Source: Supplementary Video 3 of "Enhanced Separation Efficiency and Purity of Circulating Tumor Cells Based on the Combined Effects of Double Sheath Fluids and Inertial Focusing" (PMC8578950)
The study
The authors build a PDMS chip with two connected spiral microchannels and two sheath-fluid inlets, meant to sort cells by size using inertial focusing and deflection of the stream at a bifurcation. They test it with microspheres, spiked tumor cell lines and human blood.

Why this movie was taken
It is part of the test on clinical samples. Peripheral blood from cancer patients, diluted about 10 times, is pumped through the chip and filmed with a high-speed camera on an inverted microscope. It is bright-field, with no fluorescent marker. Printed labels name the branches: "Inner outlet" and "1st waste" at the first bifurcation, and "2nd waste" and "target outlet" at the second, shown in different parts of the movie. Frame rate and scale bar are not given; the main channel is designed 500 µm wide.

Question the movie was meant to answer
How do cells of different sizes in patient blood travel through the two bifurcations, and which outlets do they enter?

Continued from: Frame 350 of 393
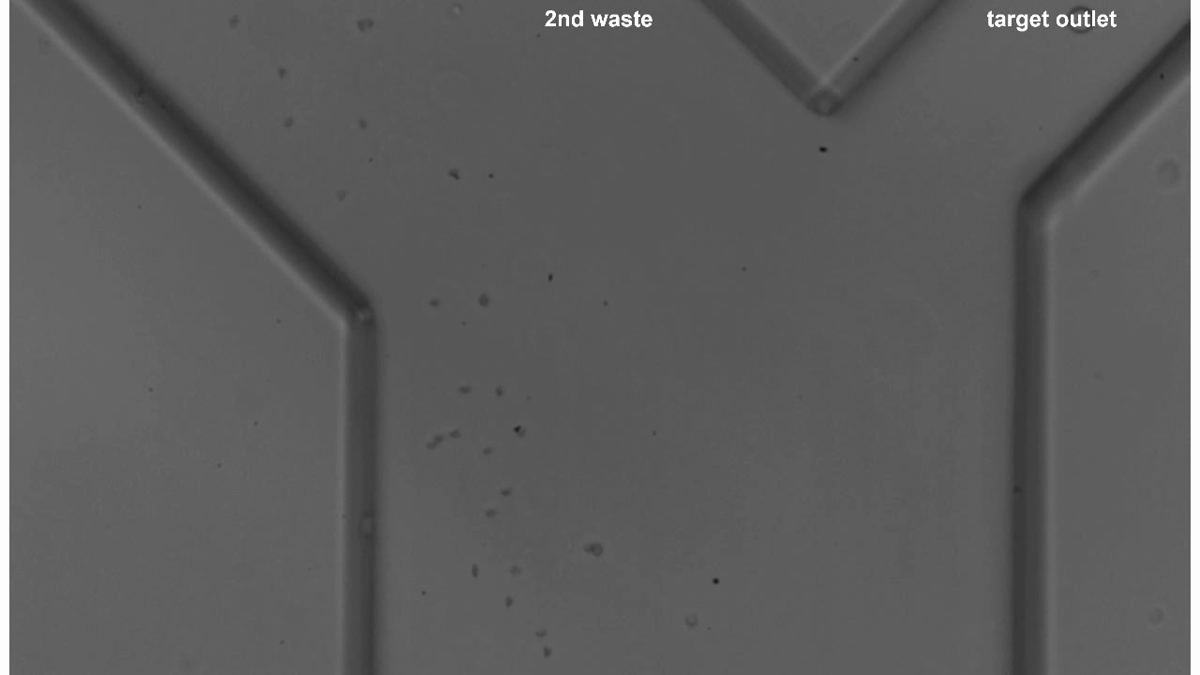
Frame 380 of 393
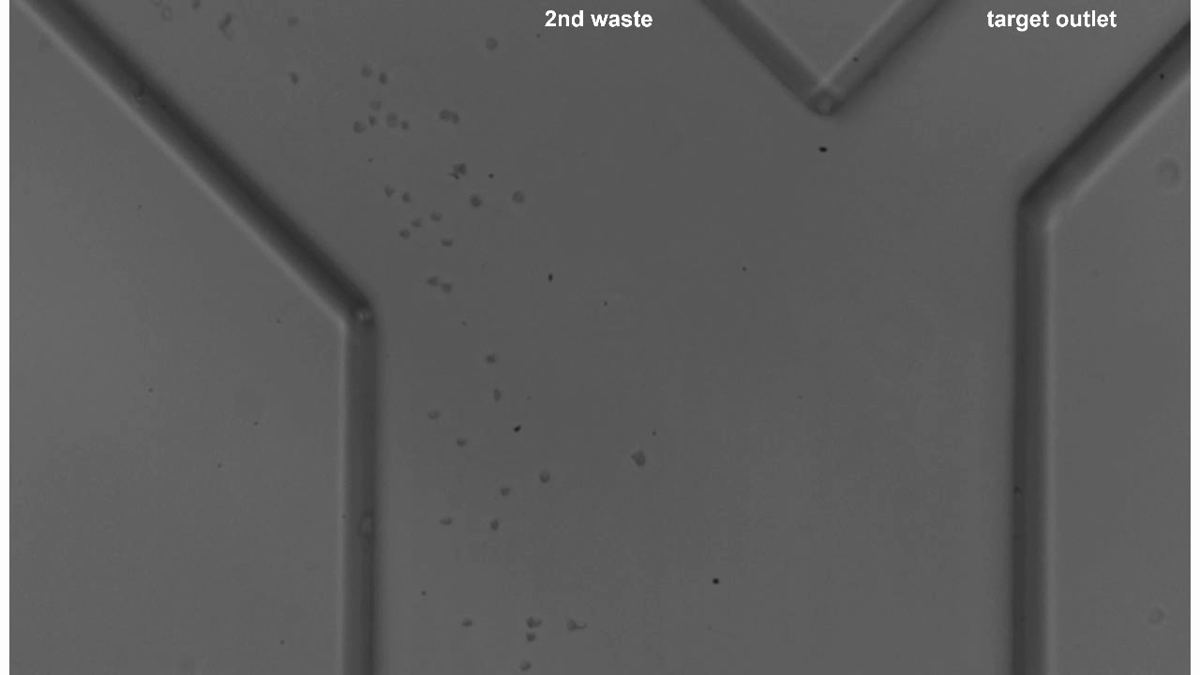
The second fork is sending not only the smallest cells to 2nd waste but also those travelling nearer mid-channel. The 12–15 µm object proves to be a close pair, a rounder cell of about 9–10 µm beside a smaller one; it bends outward and enters the waste branch. The fainter cell, about 9–10 µm across, follows: although it starts close to mid-channel, about 245 µm from the waste-side wall, its streamline still leads there. The boundary between the outlets must therefore lie on the target side of that starting lane. These sizes overlap red and white cells, so they do not show that a distinct class of cells is being excluded.

A denser burst of small cells, probably mostly red cells, passes through and turns into the same branch without widening toward the target side, so a brief rise in load does not upset the sorting. One dark clump in it loosens into separate cells, suggesting close or overlapping neighbours.

Another roundish cell of about 9–11 µm, perhaps a white cell, arrives about 205–220 µm from the waste-side wall and already veers toward waste. No second 20 µm cell appears in the target lane.

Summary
Patient blood is sorted by size because each cell reaches a fork in a lane set upstream, probably by the balance of inertial lift and Dean drag; the fork then only divides the streamlines. From frame 80 to 196, a dense band, presumably mostly red cells, fills about the outer half of the channel at the first fork and drains into 1st waste without lasting drift. Around frames 97–125, one round cell of about 20 µm travels in the nearly cell-free inner lane and leaves through the inner outlet. The band's inner edge leaks: over frames 80–196 at least seven small or out-of-focus cells also enter the inner outlet, most by sliding past the fork tip.

After the title card (frame 210), far fewer cells reach the second fork, as expected if the inner outlet, with its leaked cells and added sheath fluid, feeds it. From frame 236 to 380 these small cells leave through 2nd waste in loose bursts. A second sighting of a roughly 20 µm cell comes from about frame 301, near the opposite wall, and by about frame 350 it enters the target outlet. By frame 380, a close pair about 14 µm long and single cells of about 10 µm travelling nearer mid-channel have also gone to 2nd waste. Sizes assume a 500 µm channel.

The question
The movie answers this partly. The routes are clear: most small blood cells go to 1st waste (frames 80–196), a few leak into the inner outlet, and those seen at the second fork go to 2nd waste (236–380); a large cell takes the inner outlet (97–125), and another sighting of one takes the target outlet (301–350). No recognisable small cell enters the target outlet. No single cell clearly between about 12 and 20 µm is seen in focus, so where the size cutoff lies is untested.

The evidence is one large cell per fork, and the cut prevents linking them. Recovery, purity and tumor identity cannot be judged: there is no marker, and a large monocyte is possible. At 20 µm the cell is larger than typical patient tumor cells, with medians of 7.5–12.4 µm, and closer to cultured lines at 18–21 µm (PMC7782084). It keeps nearly the same lanes as large objects in Supplementary Video 2, described as spiked MCF-7 cells. That fits size-based sorting but means a file mix-up is not excluded.

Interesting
1. Cells of about 9–11 µm travel closer to mid-channel than most small cells, yet still bend toward 2nd waste (frames 274–380). They may be white cells, so the second fork may remove leukocytes but also lose small tumor cells, whose typical sizes overlap this range. I am fairly sure of the lane, unsure of identity. Staining CD45, cytokeratin and nuclei, then plotting size against position and outlet, would test this.

2. Blood cells leak into the inner outlet at the first fork (frames 80–196), although the sample is only a quarter of the flow entering the first spiral (300 against 900 µL/min of sheath) and its band spreads over half the channel. In another double spiral, crowding was proposed to broaden the blood stream and delay some cells (PMC13118628); this may apply here. Counting leaked cells at several dilutions would test it.

3. Some small clusters travel as units (frame 196), while other apparent clusters separate (one trio at frame 196, one pair by frame 274). This could mean weak red-cell adhesion or mere neighbours; I am unsure. Washing out plasma proteins, changing dilution and imaging depth would separate these, and platelet and leukocyte markers would show whether other cells join in.

